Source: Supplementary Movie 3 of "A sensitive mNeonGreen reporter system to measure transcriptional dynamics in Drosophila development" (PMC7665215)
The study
The authors built a fluorescent protein reporter to follow, in living early Drosophila melanogaster embryos, when and where transcriptional enhancers are active. The reporter, mNeonRep, is the fast-maturing protein mNeonGreen with nuclear localization signals, so it is meant to collect in nuclei.

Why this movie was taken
It tests the reporter on Bcd3, a short synthetic enhancer with three binding sites for the maternal activator Bicoid. One whole living embryo carrying Bcd3-mNeonRep is shown in a single panel, by confocal microscopy (40x water objective; described as a maximum intensity projection, with 3 slices 7.5 µm apart per stack). False colours show fluorescence intensity: reporter protein plus the embryo's own autofluorescence. The vitelline membrane around the embryo is strongly autofluorescent. One stack per minute; the printed clock runs from -25 to 75 min, and time zero in the paper is the onset of nuclear cycle 14. Scale bar 50 µm. The anterior-posterior orientation is not labelled in the frames.

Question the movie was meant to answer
Does this enhancer drive detectable reporter fluorescence, and if so where in the embryo and when?

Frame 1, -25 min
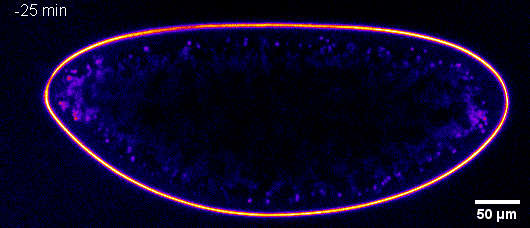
The embryo is a syncytium at this stage: nuclei divide in near synchrony without cell membranes between them, in a yolk-poor layer of cytoplasm under the surface. Maternal bicoid mRNA is anchored at the anterior pole, and other work shows that the Bicoid protein made there forms a gradient declining toward the posterior and enters nuclei. Bcd3 offers Bicoid only three binding sites, so the test is whether that input alone can drive enough transcription. The mRNA must then be translated and mNeonGreen must fold and enter nuclei, so fluorescence will lag behind enhancer activity. If the enhancer works, the expected result is anterior nuclei filling with reporter.

At 25 min before cycle 14, probably around cycle 12, there is no recognisable reporter. The cortical layer inside the autofluorescent vitelline membrane is dark, with no row of bright nuclei. The weak signal comes from irregular granules deeper than this layer, scattered along both flanks and clustered at both poles, somewhat more at the more pointed one. Their shape, depth and presence at both ends suggest autofluorescent yolk or other inclusions rather than a Bicoid response. They set the background against which any later nuclear signal must be judged.

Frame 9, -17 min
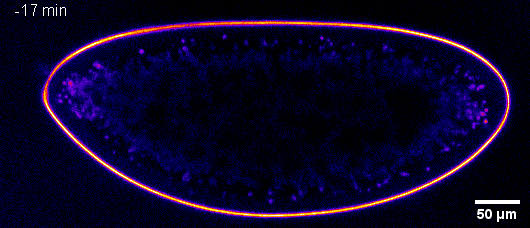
Bcd3 has still produced no detectable reporter: the cortical layer, where the nuclei should lie, stays dark at both poles and along the flanks. Bicoid may not yet be driving transcription, or transcripts may be too few or too recent to have yielded enough folded mNeonGreen. In other work, early interphases last only about ten minutes and mitosis aborts unfinished transcripts, so little output is expected before the longer cycle 14.

What does change is the cytoplasm. The granules shift and regroup over minutes, and the compact cluster at the blunter pole loosens into separate granules, without any steady gain in brightness. This favours inclusions carried by cytoplasmic movement over accumulating reporter. A mitosis, probably the one into cycle 13, likely falls near this interval and could stir them, but unlabelled nuclei leave that unconfirmed. Similar granules persist at both poles, so they still cannot identify the anterior.

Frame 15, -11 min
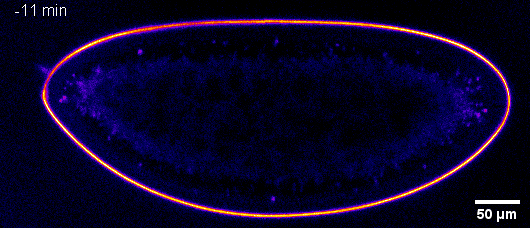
The peripheral cytoplasm is clearing as the yolk-rich interior separates from it. Many granules along both flanks fade or leave the cortical layer, and the cluster at the pointed pole draws inward and dims, leaving a wider dark layer around a smoother-edged, faintly autofluorescent core. The change is gradual, and a few granules stay near the surface. Inward transport or flow probably carries most inclusions toward the core, though some may simply leave the sampled planes.

The timing fits interphase of cycle 13. In other work, cell-cycle-linked cytoskeletal activity drives cytoplasmic flows and helps segregate yolk from the clear cytoplasm around the nuclei, but neither cytoskeleton nor nuclei are labelled here.

Bcd3 still gives no detectable reporter, as no row of bright nuclei appears at either pole. The polar signal weakens as the granules move, supporting autofluorescent inclusions over accumulating mNeonGreen. The clearing also leaves a darker background for detecting later nuclear signal.

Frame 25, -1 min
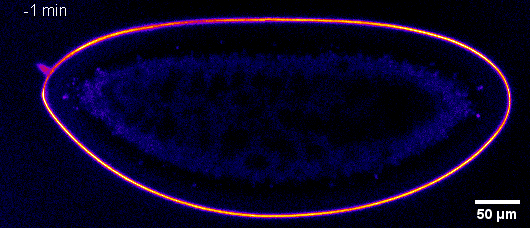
Yolk and clear cytoplasm finish separating as cycle 13 ends. At the blunter pole, most loose granules join the core edge or disappear from the sampled planes by about -6 min, and after that only a few stragglers remain outside it. Granules along the flanks also thin out. The core now has a more even, faintly autofluorescent rim around a darker, mottled interior, probably yolk bodies and other inclusions, though light lost in deep yolk could also darken the centre. The core edge hardly moves inward, so this is mainly clearing of the remaining inclusions.

Bcd3 reaches the brink of cycle 14 without detectable reporter. By the clock, mitosis 13 should fall in the last few minutes, and mitosis can disperse a nuclear protein. That cannot explain the whole absence, because the cortex was equally dark earlier in the interval. Bicoid may already be driving some transcription, but too little mNeonGreen has matured to rise above background.

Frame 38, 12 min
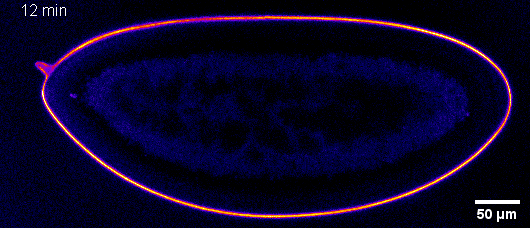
Bcd3 yields its first detectable reporter early in cycle 14. A very faint haze in the cortical layer at the pointed pole begins to rise by about 3-5 min and is clear by 9-10 min, most strongly along the flatter flank, while mid-embryo and the opposite pole stay flat. It is barely above background and no individual nuclei resolve, so scattered light from the vitelline membrane remains possible; but the membrane itself is dimming, which argues against it. The small cone on the membrane beside this pole is probably the micropyle, the sperm entry point, which lies at the anterior. If so, the haze is where Bicoid is highest. A rise this soon after the clock zero leaves little time for transcription, translation, mNeonGreen maturation and nuclear import, so the first protein probably comes partly from transcripts made in cycle 13, with cycle 14 output adding to it.

Yolk clearing is nearly complete. Flank stragglers mostly vanish by about 5 min, those at the blunter pole reach the core edge or leave the sampled planes by 3 min, and one anterior granule persists. The core edge smooths while its dark interior patches slowly rearrange, suggesting gentle continuing movement of yolk. Cellularisation should be starting, but membranes are unlabelled.

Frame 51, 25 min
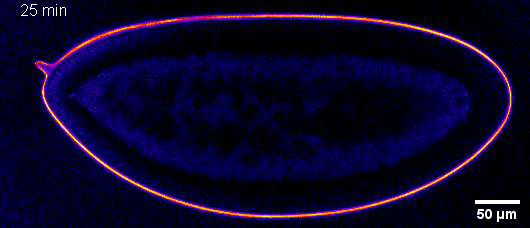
Bcd3 is now clearly driving reporter production at the anterior. The haze in the cortical layer beside the presumed micropyle brightens steadily through the interval, by about half along the flatter, probably dorsal, flank, and by 20-25 min it resolves into a row of narrow units set perpendicular to the surface, almost certainly nuclei. This rules out membrane scatter as the main source and shows mNeonGreen being imported, since the cytoplasm between this row and the yolk stays dark. The signal is strongest from the micropyle along this dorsal flank, weaker at the tip itself and on the opposite flank, falls to half by roughly a fifth of the embryo's length, and is absent posteriorly, as expected if three Bicoid sites respond only where Bicoid is high. It remains very weak compared with the membrane, so protein is probably only beginning to accumulate.

The nuclei's narrow, radial shape fits the elongation known in cycle 14 from other work, although single nuclei are barely resolved. Meanwhile the yolk core's anterior end sharpens and extends until it nearly meets the remaining granule, probably through slow yolk flow during cellularisation, whose membranes are unlabelled.

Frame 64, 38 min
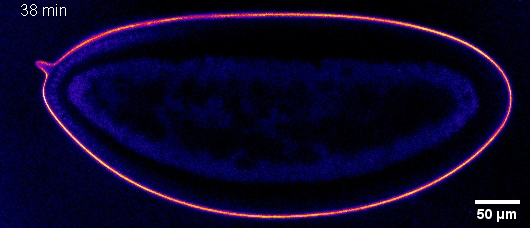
Bcd3 reporter is redistributing rather than simply accumulating. Beside the micropyle and at the tip, nuclear signal peaks at about 25-29 min and then slips back slightly, while nuclei farther along the probably dorsal flank keep brightening until about 35 min. The peak therefore moves from the extreme anterior to roughly a tenth of the embryo's length, and the posterior fade extends a few per cent, to about 22%. Three sites may be too few to respond at lower Bicoid levels, which would keep the domain short. Loss at the tip, where Bicoid is highest, needs another cause: in other work Torso signalling at the poles dampens Bicoid-driven expression there in cycle 14, so output may be falling while protein turns over or bleaches. Torso activity is not reported here.

The yolk core remodels more visibly. It takes in the last anterior granule by about 29 min, then its pointed anterior end becomes blunt and rounded, while its posterior end extends slightly and rounds by 38 min. Its rim narrows and brightens at both ends, more at the anterior. Inclusions carried by yolk flow probably pack there; some reporter in the anterior yolk cannot be excluded, although the cytoplasm between rim and nuclei stays dark. Ingrowing membranes and cytoskeletal forces during cellularisation may help shape the core, but neither is labelled.

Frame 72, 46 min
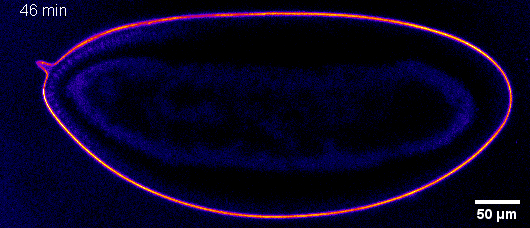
The embryo is probably passing from cellularisation into gastrulation. The yolk core changes slowly until about 42 min, then its edge retreats by roughly 10 µm on the ventral side of mid-embryo and 10-20 µm dorsally, at about 3 µm per minute, widening the clear layer from some 40 to 50 µm ventrally and from about 55 to 62-77 µm dorsally. The anterior end of the core stays put and the posterior end draws in only slightly. Cellularisation in its fast phase could contribute, but the clear layer was already deeper than the roughly 30 µm furrows of cycle 14 [PMC5786337], so cell lengthening alone fits poorly. Early mesoderm invagination on the presumed ventral side, with yolk pushed out of the sampled planes, could explain the rest; neither membranes nor mesoderm are labelled and no furrow or fold is visible. The core also dims centrally, probably as yolk rearranges or leaves the sampled planes.

Bcd3 reporter stays confined to the anterior, but its pattern keeps shifting. Individual nuclei separate more clearly along the presumed dorsal flank, where the domain creeps to about a quarter of the embryo's length, while the nuclei at the tip dim slightly. The sharper row supports mNeonGreen retention in nuclei and perhaps more regular nuclear alignment.

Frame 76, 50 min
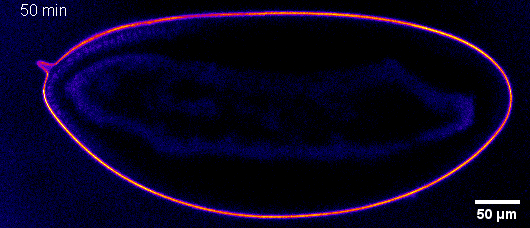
The yolk core is now being deformed locally rather than just narrowed, as gastrulation begins. Its presumed dorsal-posterior edge flattens by 47-48 min and turns concave by 50 min, leaving a sharp shoulder in front and a narrow, blunt posterior tip that barely retreats. The ventral edge withdraws another 14 µm at mid-embryo, the dorsal edge 5-10 µm, and a smaller indentation forms on the presumed ventral side near the anterior.

General cell lengthening would press evenly, so posterior cells are probably now pushing on the yolk, as the posterior midgut primordium does when gastrulation begins in other work. Mesoderm invagination, which closes at about the same time as this primordium invaginates [PMC4636290], would explain the ventral withdrawal. The outline alone proves neither: membranes are unlabelled and no surface fold is visible. The clear layer, over 60 µm deep at mid-embryo, exceeds the usual cell height of about 35 µm, so it probably includes invaginating tissue, yolk-poor cytoplasm or unseen yolk.

Bcd3 reporter stays in anterior nuclei along the presumed dorsal flank, but the row around the tip and onto the ventral side of the head fades further. Turnover without replacement, bleaching or early head movements could all contribute. The posterior stays dark despite the reshaping, consistent with expression limited by anterior Bicoid.

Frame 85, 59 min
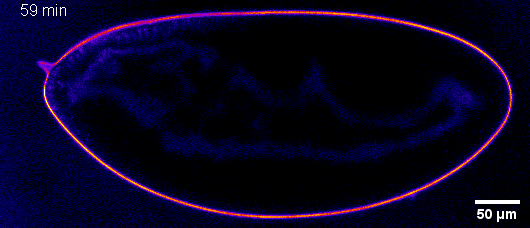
Gastrulation movements now reshape the embryo, and germband extension is the likeliest driver. The dorsal-posterior indentation deepens into a broad bay whose anterior limit, the former yolk shoulder, travels some 80 µm toward the head, roughly 9 µm per minute. A second dorsal hollow deepens ahead of it, mostly after 53 min, squeezing the shoulder into a narrow spike. In other work, intercalating germband cells push the posterior midgut primordium forward along the dorsal side, and dorsal folds appear ahead of it as extension starts [PMC4636290]; unlabelled tissue doing so would explain the bay, the second hollow and the thin yolk strip left beneath. This supports the earlier guess that posterior cells press on the yolk.

The anterior yolk is also pinched from the ventral side, and breaks in its rim appear dorsally and ventrally by 59 min. Cephalic furrow formation or head-tissue invagination could cause them, but no furrow membrane is visible.

Bcd3 reporter is being lost from the tip. The row there breaks into scattered nuclei by 54-55 min and falls close to background by 59 min, while nuclei farther along the dorsal head stay distinct. Reporter turnover after enhancer output falls, bleaching, or head cells moving out of the sampled planes could explain this.

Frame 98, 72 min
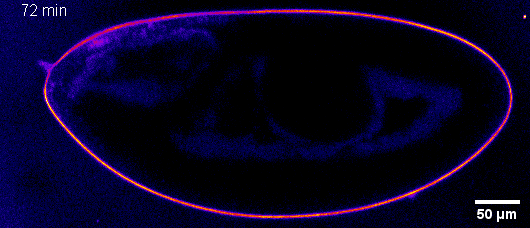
Germband extension continues and then slows, matching the fast-then-slow pattern known from other work. The narrow yolk spike ahead of the advancing posterior tissue moves headward at about 8-10 µm per minute until 64 min, then falls to 2-3 µm per minute up to 72 min. The dorsal bay deepens into a rounded pocket that nearly pinches the yolk beneath it by 68-72 min, while its rear wall follows forward and posterior yolk spreads into a triangle behind it. Unlabelled posterior midgut, still sinking inward, and the germband behind it probably fill this space. The hollow ahead is compressed, and the head yolk becomes a rounded mass nearly separate from the trunk yolk.

Bcd3 reporter brightens along the dorsal head, mostly after 65 min, but the regular row gives way to clustered signal. A compact group just behind the micropyle nearly doubles between 65 and 72 min. Renewed mNeonGreen accumulation is likely, though crowded nuclei or nearby yolk pressed against the surface may add to it. Cell rearrangement or post-blastoderm mitoses could disrupt the row. The tip stays largely dark apart from a small bright body of uncertain nature, and the posterior stays dark: its tissues move, but gain no reporter.

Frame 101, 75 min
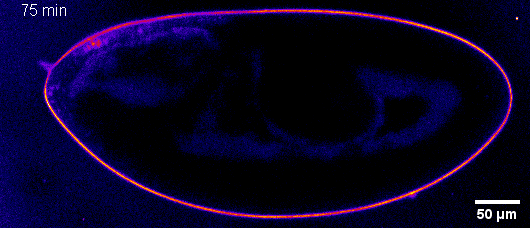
Bcd3 reporter is still rising in the dorsal head as the movie ends. The compact group of cells just behind the micropyle gains about a third in three minutes, steadily from frame to frame, and reaches the strongest signal so far, while the dorsal head behind it rises only slightly and a few faint spots show at the tip. Bicoid is known from other work to decay during cycle 14, so this late gain may owe more to translation of remaining mRNA and stable mNeonGreen than to new enhancer activity, unless another head factor now acts on the construct. Crowded nuclei or autofluorescence could add to it, although the vitelline membrane itself is not brightening overall.

Germband extension has entered its slow phase: the yolk spike ahead of the pocket creeps headward by only 1-2 µm per minute. The dorsal corner of the posterior yolk moves forward at about 3 µm per minute, and the yolk's rear end rounds, probably under pressure from unlabelled surrounding tissue.

Overall, Bcd3 drives weak but detectable expression, confined to the anterior and visible only from early cycle 14. It does not simply accumulate: it fades from the tip and is last seen rising in the dorsal head. The posterior stays dark throughout.

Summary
Maternal Bicoid forms an anterior-to-posterior gradient, and Bcd3 should turn its presence in nuclei into nuclear mNeonGreen after transcription, translation, folding and import. From -25 to -1 min the embryo showed no detectable reporter, while autofluorescent inclusions, probably yolk, cleared from the cortex into a central core. A faint anterior haze began to rise by about 3-5 min and resolved into a row of probable nuclei by 20-25 min. It brightened to about 29-35 min; then the nuclei at the tip faded, close to background by 59 min, while the domain along the dorsal flank persisted and crept to about a quarter of the embryo's length. The yolk core meanwhile rounded, then narrowed from about 42 min at some 3 µm per minute, probably as cellularisation gave way to gastrulation. From 47-50 min, posterior tissue probably began indenting the yolk, and germband extension likely carried this pocket headward, fast until about 64 min and slowly thereafter. Reporter rose again in the dorsal head after 65 min, steadily to the end. Posterior tissues moved but gained no reporter.

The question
Yes: Bcd3 drives detectable but weak fluorescence in anterior nuclei during cycle 14. The 25 min frame first shows the row convincingly; 38 and 50 min show it strongest along the presumed dorsal flank and weakening at the tip, fading within roughly the first third of the embryo. The -25 and -1 min frames show no earlier signal, and 75 min the strongest. The answer is clear for place but partial for timing: fluorescence lags transcription, and early output could lie below background. In the same study an embryo with the hb_ant enhancer reached far brighter nuclei by 12 min, so the weakness is probably Bcd3's own, though display scaling may differ. One embryo, without an enhancerless control or Bicoid mutant, cannot prove dependence on Bicoid or measure strength. The micropyle supports the anterior assignment, and the pocket's later dorsal, headward movement agrees.

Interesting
1. Reporter fades from the tip (38-59 min), where Bicoid should be highest, and the ventral flank stays weaker than the dorsal. In the hb_ant embryo the tip and both flanks stayed bright, so geometry alone is unlikely. Torso signalling at the pole, reported in other work to dampen Bicoid-driven expression, is a candidate; bleaching and cell movement are others. The fading is fairly certain, its cause is not. Imaging Bcd3 in embryos lacking Torso activity, with a nuclear marker and nascent-transcript imaging, would test it.

2. A dorsal head group brightens late (65-75 min), when Bicoid should be declining. Stable protein, persistent mRNA, nuclear crowding or new head-specific activation are possible. The brightening is fairly certain, its cause is not. MS2 live transcription imaging with a nuclear marker, plus photobleaching to measure new synthesis, would separate these.

3. The clear layer exceeds 60 µm at mid-embryo by 50 min, deeper than the roughly 35 µm expected for blastoderm cells, and was already about 40-55 µm before the yolk retreated. Yolk-poor cytoplasm, invaginating mesoderm or dim yolk might fill it. The depth is clear, its content uncertain; membrane and yolk labels, with deeper light-sheet imaging, would show which.

